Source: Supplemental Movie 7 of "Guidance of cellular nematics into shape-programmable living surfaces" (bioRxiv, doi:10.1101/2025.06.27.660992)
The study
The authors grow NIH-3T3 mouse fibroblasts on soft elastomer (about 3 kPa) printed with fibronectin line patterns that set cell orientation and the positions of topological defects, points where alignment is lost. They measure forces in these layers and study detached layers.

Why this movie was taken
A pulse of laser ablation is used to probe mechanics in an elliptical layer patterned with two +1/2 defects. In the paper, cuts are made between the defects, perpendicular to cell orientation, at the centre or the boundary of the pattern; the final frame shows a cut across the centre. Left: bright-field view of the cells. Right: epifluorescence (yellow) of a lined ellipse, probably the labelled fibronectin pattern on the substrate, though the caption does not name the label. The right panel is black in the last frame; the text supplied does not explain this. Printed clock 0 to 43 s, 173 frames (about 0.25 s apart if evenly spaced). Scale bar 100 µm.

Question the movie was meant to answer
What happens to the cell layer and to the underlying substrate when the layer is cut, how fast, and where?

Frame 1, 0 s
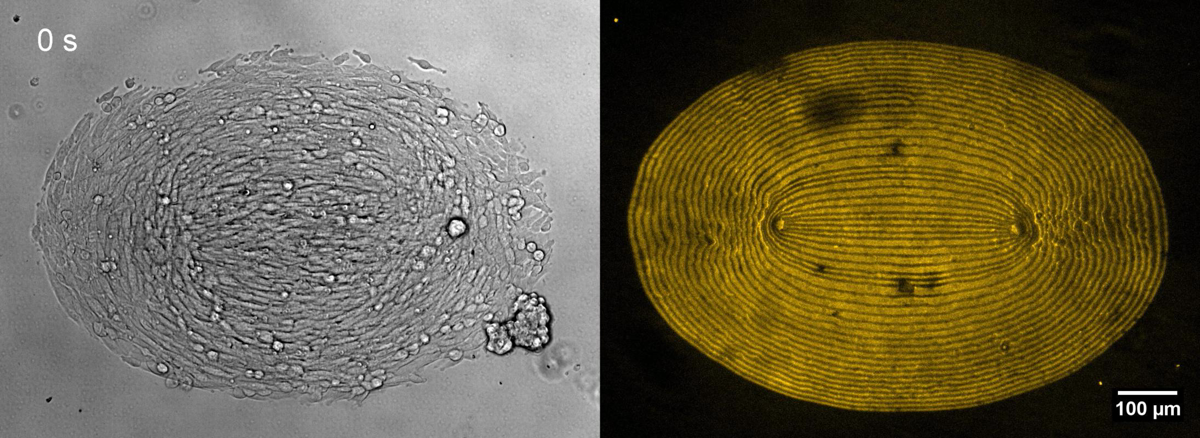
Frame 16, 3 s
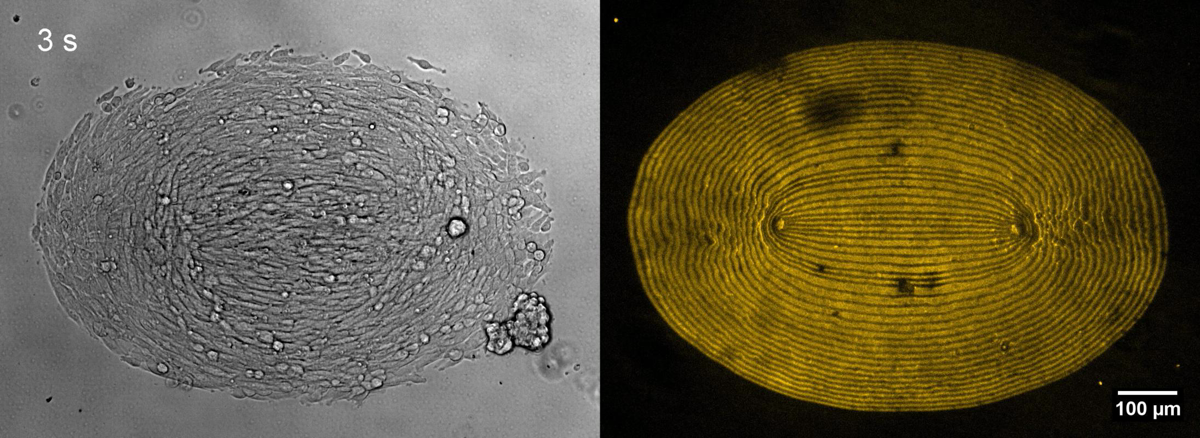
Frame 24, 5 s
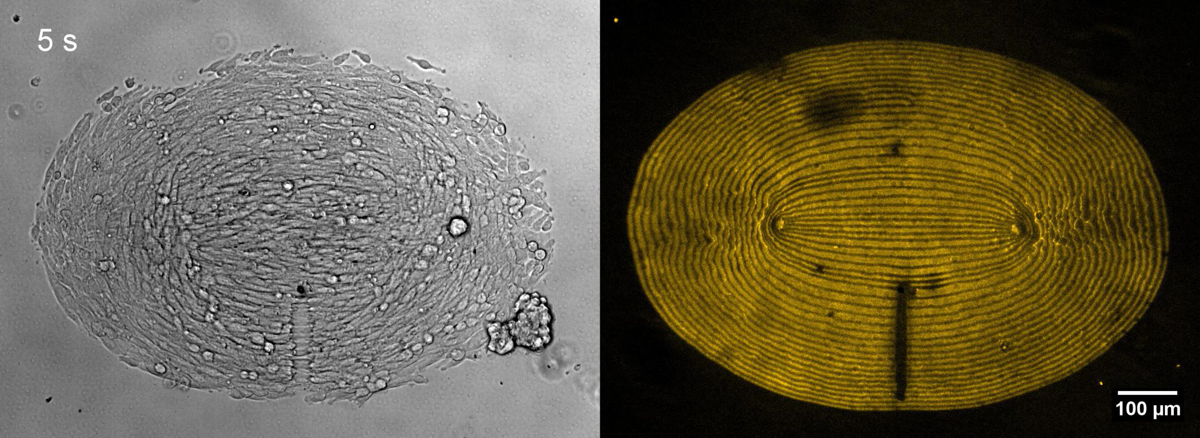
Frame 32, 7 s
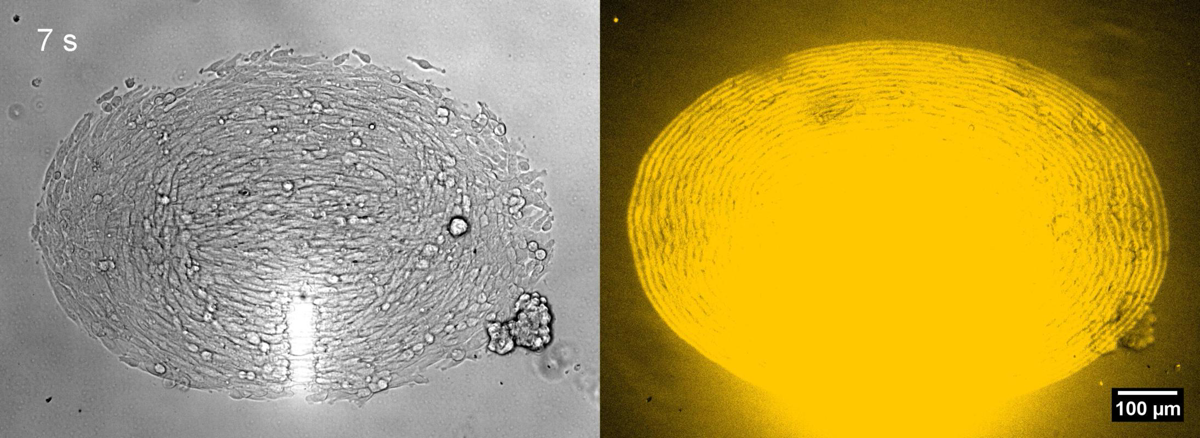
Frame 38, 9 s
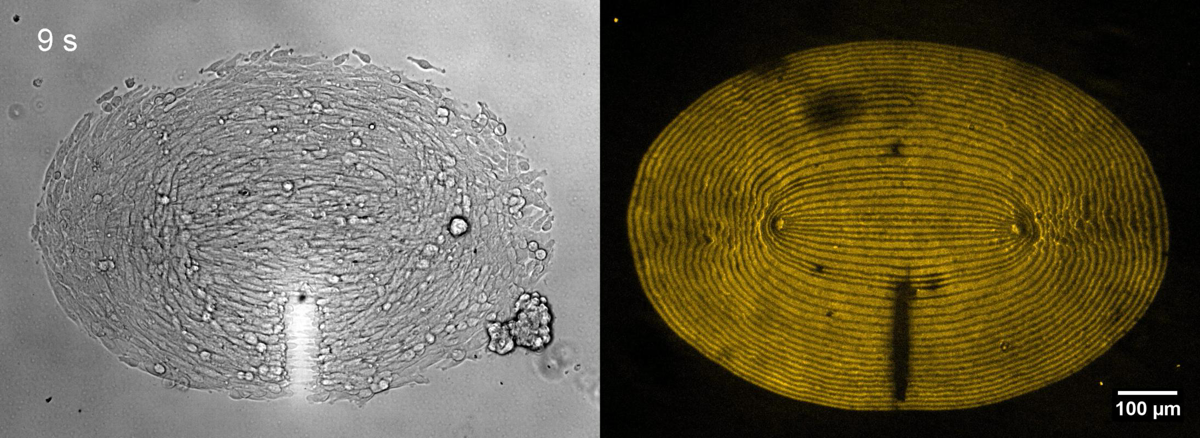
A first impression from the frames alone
Wavy lines look in register across neighbours, as if the surface is wrinkled or creased by cells curving around the defect heads. Seen: beyond the cores, adjacent lines kink at similar positions, forming bands directed outward along the axis, and one line just outside the left core looks unusually bright and zigzag. The bands move with the surface but keep their form after all cuts. Established: compression buckles a surface into ridges lying across the compression direction, and soft elastomers can crease under large compression. Inference: cells running around the arcs compress the lines along their own length, perpendicular to the axial tension that was released, which would explain why the bands survive. A printing fault could also distort neighbouring lines together.

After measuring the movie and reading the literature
Printed lines kink beyond each defect head
In one fibroblast sheet, the printed lines beyond both defect heads are distorted, with neighbouring lines kinking together clearly at one of the two ends; the kinks mostly outlast cutting the sheet, and whether cells made them or the surface is wrinkled was not tested.

The tests that would decide the cause are absent: no image of this dish before seeding, none after removing cells, no surface height and no second labelled pattern. Four other movies do not show the lines. What follows is one pattern with two ends.

Fibroblasts in this elliptical sheet pull along the axis joining two +1/2 defects, and the printed lines beneath act as a strain gauge. Beyond both heads, 2 of 2, the lines are distorted. They kink in register at 1 of 2. On the left, ten gaps wave by 1.6 µm rms and neighbours correlate at 0.81 (null 0.09). On the right they correlate at 0.40, no better than the arms above and below (0.44, 0.41), though waving is larger; nearer the core they form an untraceable zigzag network. Between the defects lines are nearly straight.

After all cuts the kinks keep their shape (0.98 and 0.92) with 10-15% less amplitude; rms fell in 15 of 19 lines and rose in 4. Axial shortening of 4-5% accounts for part; final strain along the lines is within -0.3 to +0.6%. Survival fits compression that this cut does not release, but it equally fits a fixed fault.

The sheet was holding at least 4-5% axial stretch ahead of the heads. If the published design was the one printed, the stretch beyond the left core was about 22%, still 16% at the end (design read by eye). The paper uses other spacings too, so this is an inference. The published pattern photograph has smooth arcs, but is another dish and perhaps the only comparison. I put cell-made distortion at about 65% and a prior fault at 30%.

Wrinkling is a further step and unshown. A ridge lying straight along the axis would not move a line sideways in top view, whereas the left kinks are sideways by up to 7 µm. Uneven pulling explains this more directly; oblique or zigzag folds remain possible. Bright dotted line edges hint at relief. Bright-field bars at the left kinks do not stand out from cell texture, and their change could be focus. Bare soft solids crease only near 36% compression, which was not measured here.

The paper's searched text does not mention kinked lines; Fig. S7C shows this same sample without remark. Contractile cells are known to wrinkle plasma-treated silicone of the same make (PMC9010416), so even the strong reading would be a new place for a known effect. Imaging one pattern before seeding and after cell removal, with a height scan, would settle it.

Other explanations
(1) True wrinkles or creases from compression along the arcs (25%). For: strain along the lines hardly changed finally; bright dotted edges and merging lines at the right; faint ladder-like bars in bright field at the left kinks, 4-7 px apart. Against: kinks are sideways; compression and height were not measured; bare soft solids crease at stretch 0.638, about 36% compression, not shown here, although a stiff skin would lower this (established knowledge); bars are no stronger than cell texture elsewhere and their growth after cutting could be focus; at the right, where zigzags are strongest, there is no excess registry.
(2) Printing or coating fault already there before cells (30%). For: shape survives all cuts at 0.92-0.98; the two ends differ; the axial shortening alone explains part of the amplitude loss; no pre-seeding image. Against: both ends affected; smooth arcs in Fig. 4B and designs; amplitude falls more than axial shortening alone predicts, but only by some 5-10%.
(3) Optical distortion (5%). The microscope is inverted, so cells should lie behind the pattern; not tested by a second channel.
(4) Permanent deformation or remodelled fibronectin after initial cell pulling: a variant of the cell-made case that also survives cutting; cannot be separated.

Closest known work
PMC9010416 (Wrinkle force microscopy; opened, passages) is nearest: smooth-muscle cells wrinkle CY 52-276 silicone (1.2:1, plasma-treated), wrinkles mostly perpendicular to force. Same: silicone product and cell force on its surface. Differs: deliberate stiff skin, no programmed defects, wrinkles seen directly. What would be new here, if cells are the cause, is only the place: kinked lines ahead of programmed +1/2 defects in a sheet, in one pattern.
PMC5799209 (crease nucleation; opened, passages): soft solids crease at stretch 0.638; no cells.
PMC10126204 (crease ahead of a probe dragged on a soft surface; not opened, abstract only).
Five searches including the title found no report of kinked or wrinkled substrate ahead of +1/2 defects; open PMC titles and abstracts only.

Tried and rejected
Automatic peak-picking of the left core jumped to the bright zigzag line in two segments (x=158 and 156); only pre and post3 separations are used. Pattern after detachment in S9, S13, S15: not visible; no creases seen in phase contrast, but without a positive control this counts for little. Bright-field ladder as proof of ridges: not specific. Right-hand registry as support: rejected, equal to the arms. Compression along the lines relative to the print: not measurable, since points along a line cannot be identified. Right core-side lines merge and could not be traced.

